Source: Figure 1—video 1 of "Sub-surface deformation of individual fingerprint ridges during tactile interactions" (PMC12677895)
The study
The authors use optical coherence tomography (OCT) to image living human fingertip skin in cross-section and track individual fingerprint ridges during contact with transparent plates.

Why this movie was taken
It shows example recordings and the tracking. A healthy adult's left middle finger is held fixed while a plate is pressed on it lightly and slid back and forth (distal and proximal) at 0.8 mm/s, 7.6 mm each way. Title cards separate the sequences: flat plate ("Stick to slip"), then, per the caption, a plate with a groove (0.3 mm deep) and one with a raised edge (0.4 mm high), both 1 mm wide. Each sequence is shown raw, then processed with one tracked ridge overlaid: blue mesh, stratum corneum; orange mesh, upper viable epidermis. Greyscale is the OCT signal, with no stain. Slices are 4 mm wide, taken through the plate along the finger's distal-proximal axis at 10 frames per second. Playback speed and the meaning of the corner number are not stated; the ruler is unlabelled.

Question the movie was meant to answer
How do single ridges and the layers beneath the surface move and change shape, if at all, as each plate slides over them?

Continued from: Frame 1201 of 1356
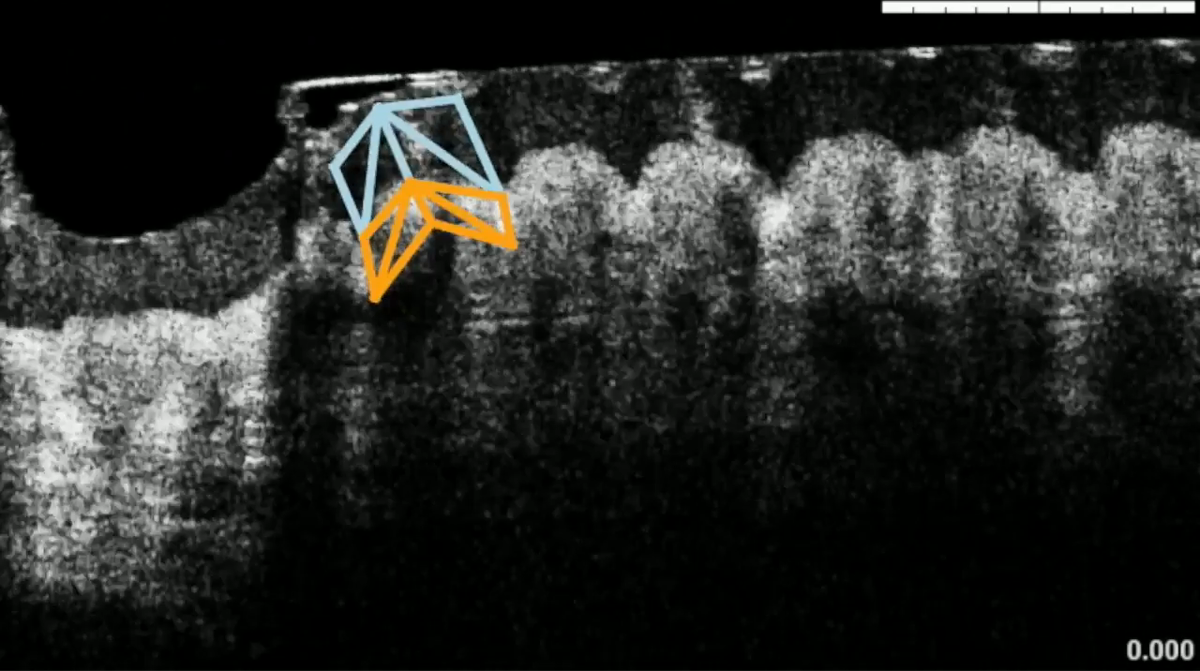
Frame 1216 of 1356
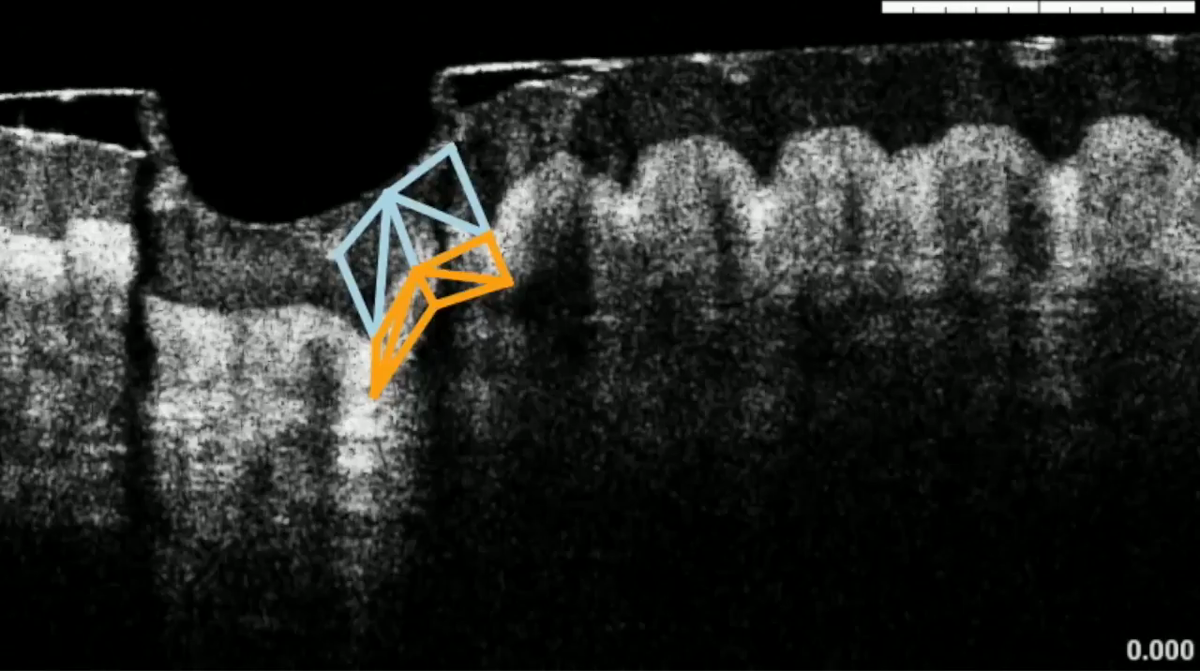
The tracked ridge is drawn down the leading flank of the dent, and its deformation changes from folding at the crest to shear across the whole ridge. The edge advances about 0.5 mm (4 mm slice assumed) with almost no sideways shift of the ridge, so the skin is still slipping. The near furrow and crest sink first; the far furrow follows mostly late, as the edge's wall reaches it. The stratum corneum's outer face straightens, and both that face and its boundary with the viable epidermis now slope by about 42°.

The ridge's sides keep nearly the same lean, about 23°, so "tipping" alone is now too simple: its near side is pushed deeper than its far side. The epidermal dome flattens by roughly 40% while stratum corneum thickness at the crest barely changes, again suggesting that the living layer yields more. Refraction at the wall probably exaggerates the sinking.

The next ridge's near shoulder begins to droop as the air wedge reaches it, while those farther ahead keep their domes. Bending therefore passes from ridge to ridge.

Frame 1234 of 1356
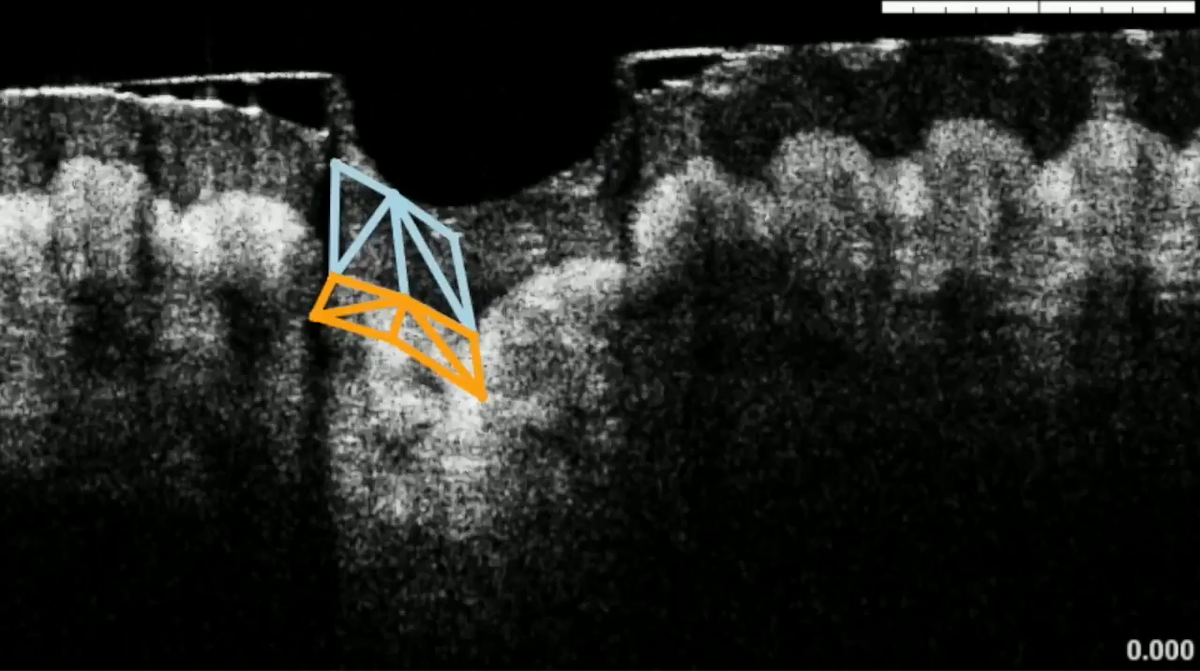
The tracked ridge rides through the dent and reverses its tilt while staying in place. The edge advances about 0.6 mm (4 mm slice assumed) but the ridge crest hardly moves sideways, so the skin is still slipping. First the ridge's far side sinks until its outer face is nearly level at the cup floor. Then, as the trailing wall arrives, its rear side lifts abruptly, leaving the face sloping about 30° the opposite way. The ridge's midline lean falls from about 21° to 6° without reversing, so vertical shear across the ridge, more than rigid rotation, fits both flanks.

At the floor, the stratum corneum becomes wedge-shaped, about a fifth narrower outside than inside, as expected when concave bending compresses its surface. The epidermal dome flattens most on the trailing flank. Stratum corneum thickness at the crest now rises by about a quarter, weakening my constant-thickness reading, though refraction may contribute.

Ridges ahead are drawn down in turn, while domes reappear behind. Each ridge probably gives its afferents two opposing strain pulses.

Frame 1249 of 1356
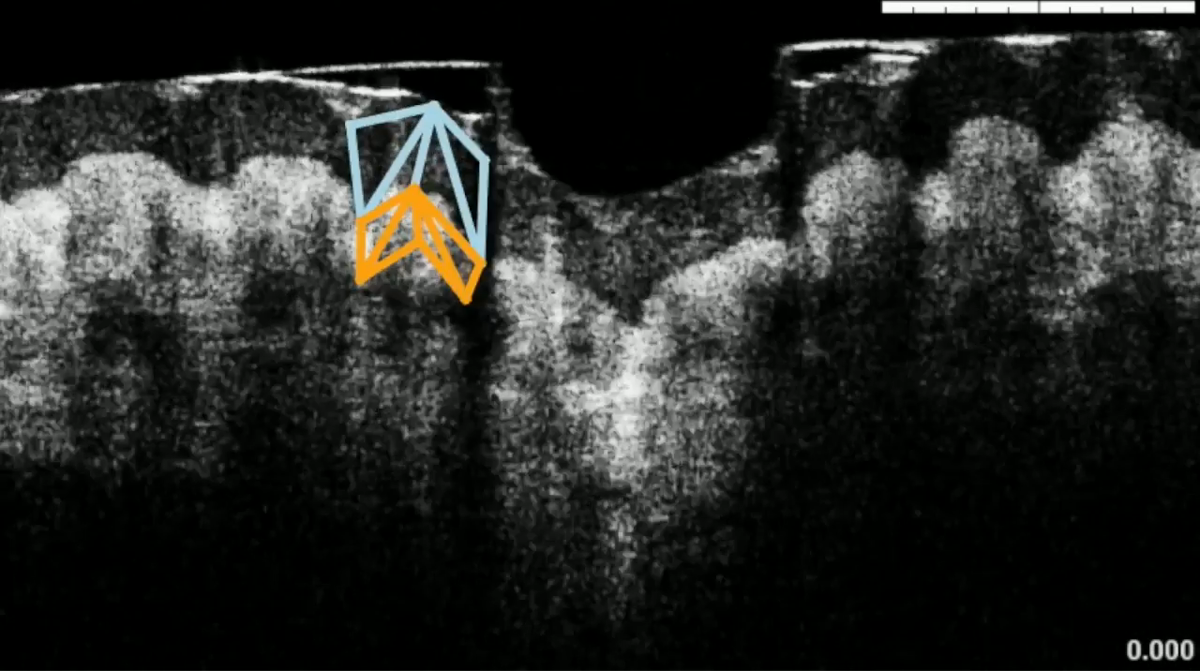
The tracked ridge springs out of the dent as the raised edge passes, regaining in sequence what it lost. Its rear side rises first, then its crest, and its far furrow last, as the trailing wall crosses each; refraction there probably exaggerates the jumps. The edge advances about 0.5 mm (4 mm slice assumed) while the crest moves only about 0.14 mm the same way, so the skin still mostly slips, with slight drag.

The nearly flat epidermal dome recovers to roughly 0.15 mm, consistent with elastic storage in the soft tissue. The ridge now bulges into the air wedge, unsupported by the plate. Its outer contour lengthens by about 10-15%, fitting convex bending at the shoulder after concave bending in the cup. Its crest line swings from about 8° backward to 14° forward, although its sides stay near upright.

Stratum corneum thickness at the crest peaks briefly as the wall crosses, then falls back, so the thickening I reported earlier may have been partly optical. The next ridge now occupies the cup.

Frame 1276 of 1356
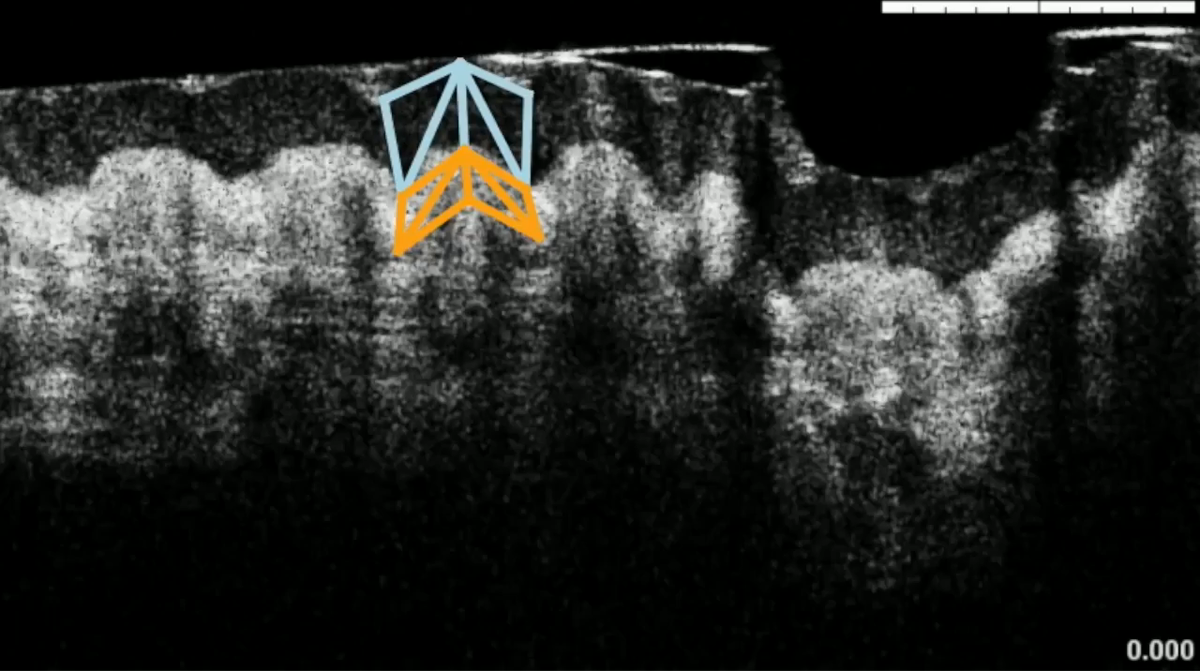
The tracked ridge settles back against the plate as the raised edge moves about 0.9 mm on (4 mm slice assumed), completing most of its shape recovery. In the first half, its forward-tilted outer face, about 14° at the start, levels to lie nearly parallel with the plate and its crest regains contact; then it barely changes while the edge keeps advancing. Recovery therefore seems to follow release of local bending, with no obvious slow creep.

The viable epidermis regains a nearly symmetrical dome, about 0.13 mm high, and stratum corneum thickness at the crest stays steady. Recovery is not exact: the stratum corneum mesh is now about 15% wider outside than inside, and leans only about 4° instead of the original 15°. The ridge drifts roughly 0.1 mm with the plate, so friction probably keeps it sheared while it still mostly slips.

The neighbour emerges with a rounded dome, and the next ridge broadens and flattens in the cup, repeating the cycle ridge by ridge.

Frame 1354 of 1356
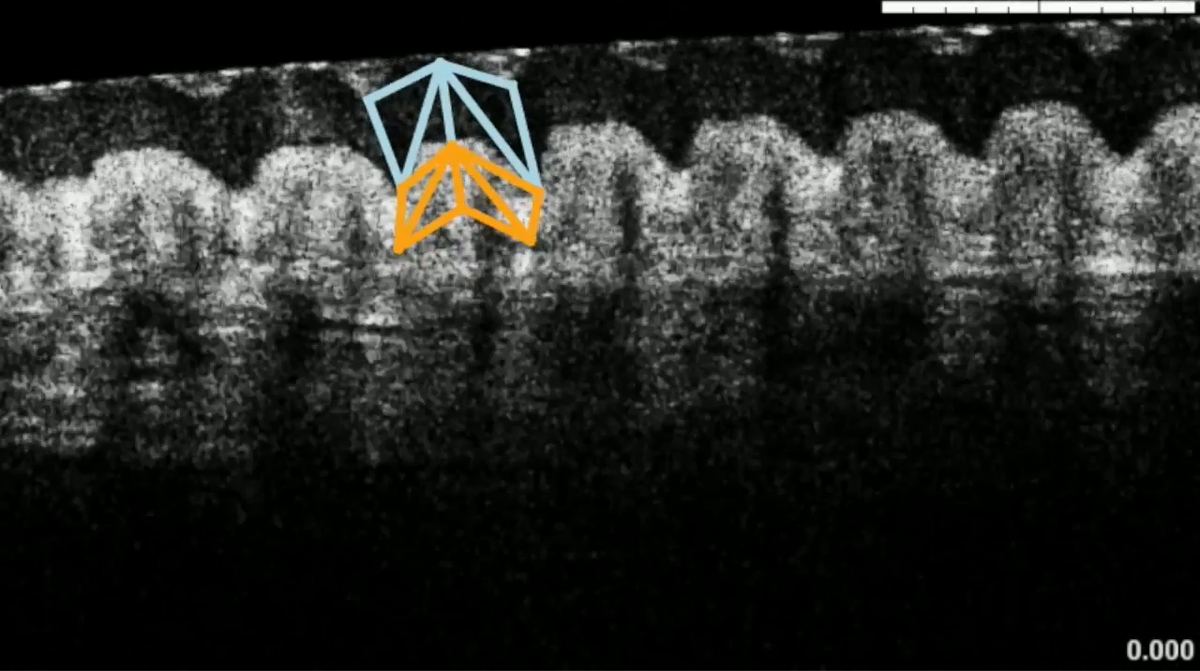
The fingertip regains its regular relief as the raised edge leaves, and the tracked ridge recovers its lean later than its outline. The ridge first rides about 0.1 mm with the plate (4 mm slice assumed), then recoils nearly 0.2 mm the other way while the receding air wedge shows the plate still advancing. Stretched deep tissue is probably pulling it back through slip. It then catches, is carried about 0.15 mm at close to the plate's pace, and slips part of the way back, so friction here holds and releases intermittently.

The lean grows from roughly 5° to 12° while the ridge still rides with the plate, because the viable epidermis advances slightly more than the stratum corneum crest. It reaches about 17° during the recoil, near its starting 15°, and then changes little. The mesh's inner boundary widens about 12%, so the ridge loses most of its outward flare, while crest thickness and dome height stay nearly constant. The last indented ridges also resume domes about 0.5 mm apart.

This lean opposes plate drag and survives both carrying and recoil, favouring natural obliquity; the earlier residual probably reflected the nearby edge more than steady friction.

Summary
Fingertip ridges couple a tough stratum corneum to a softer, folded viable epidermis, so surface forces reach touch receptors as layered deformation. Distances assume a 4 mm slice. Groove and edge cross at about 0.034 mm per frame, so at the nominal 0.8 mm/s roughly 23 frames make one second. Each processed clip replays part of the raw recording before it.

On the flat plate (frames 94-385), crests pressed flat while deeper domes persisted. The skin was carried at a steady pace matching the plate's for about 2.4 mm, stalled near 2.75 mm and crept back 0.25 mm. The tracked ridge finished leaning in its direction of travel.

The groove (478-676 raw, 679-844 processed) passed over skin that had largely stopped following the plate. The skin rose only about 0.1 mm into it, and the tracked ridge tilted one way, then the other.

The raised edge also slid under ridges that mostly stayed put (862-1144 raw, 1147-1354 processed). The tracked ridge sloped into the dent (1201-1216), reversed its surface slope (1234), sprang out (1249) and regained its outline (1276), then its lean (1354). The raw recording ends with skin carried 0.35 mm back (1132-1144), probably as the plate reversed; the processed clip stops just before this.

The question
Largely answered for one ridge per plate. On the flat plate, the ridge translates with little tilt, then shears by roughly 15° once it stalls, with stratum corneum thickness little changed (265-385). Slip onset is inferred from its fall below the plate's pace.

At the groove, the ridge broadens at the rims, slopes about 13° and then 14° the opposite way, and recovers by 769-844. Air in the groove makes the skin look higher, so true bulging may be small.

The raised edge deforms ridges most. Each deforms only when the edge is within about a ridge width (1201). Its two sides then sink and rise in sequence, its surface slope reverses, and the epidermal dome flattens (1216-1234). Recovery is largely complete by 1276-1354. Vertical shear and bending describe this better than rigid tilting. Refraction at the edge walls probably exaggerates some changes.

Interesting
1. *Two opposing slopes per feature.* The ridge face sloped about 42° one way (1216), then 30° the other (1234) at the edge; at the groove the order was reversed and the slopes about 13-14° (733-757). The order could tell afferents a bump from a hollow, or which way it moves. I am fairly confident of the reversals, though not their size; the neural role is a guess. Test: reverse the plate and pair matched OCT with microneurography.

2. *The living layer yields most.* Under the edge, the dome nearly flattened, then regained about 0.13-0.15 mm, while stratum corneum thickness changed less; over the groove, skin bridged rather than filled the gap. Soft epidermis may concentrate strain near Merkel cell endings. Moderate confidence, given refraction and out-of-plane motion. Test: volumetric OCT with refraction correction, comparing dry and hydrated stratum corneum.

3. *A lean that returns.* In the edge sequence furrows and duct slanted before the stroke, kept that slant through 0.9 mm of drag, and the tracked ridge returned to about 17° after the edge. Natural obliquity is the simplest reading, though an earlier stroke could have set it. Moderate confidence. Test: image unloaded ridges, then both stroke directions at several friction levels.

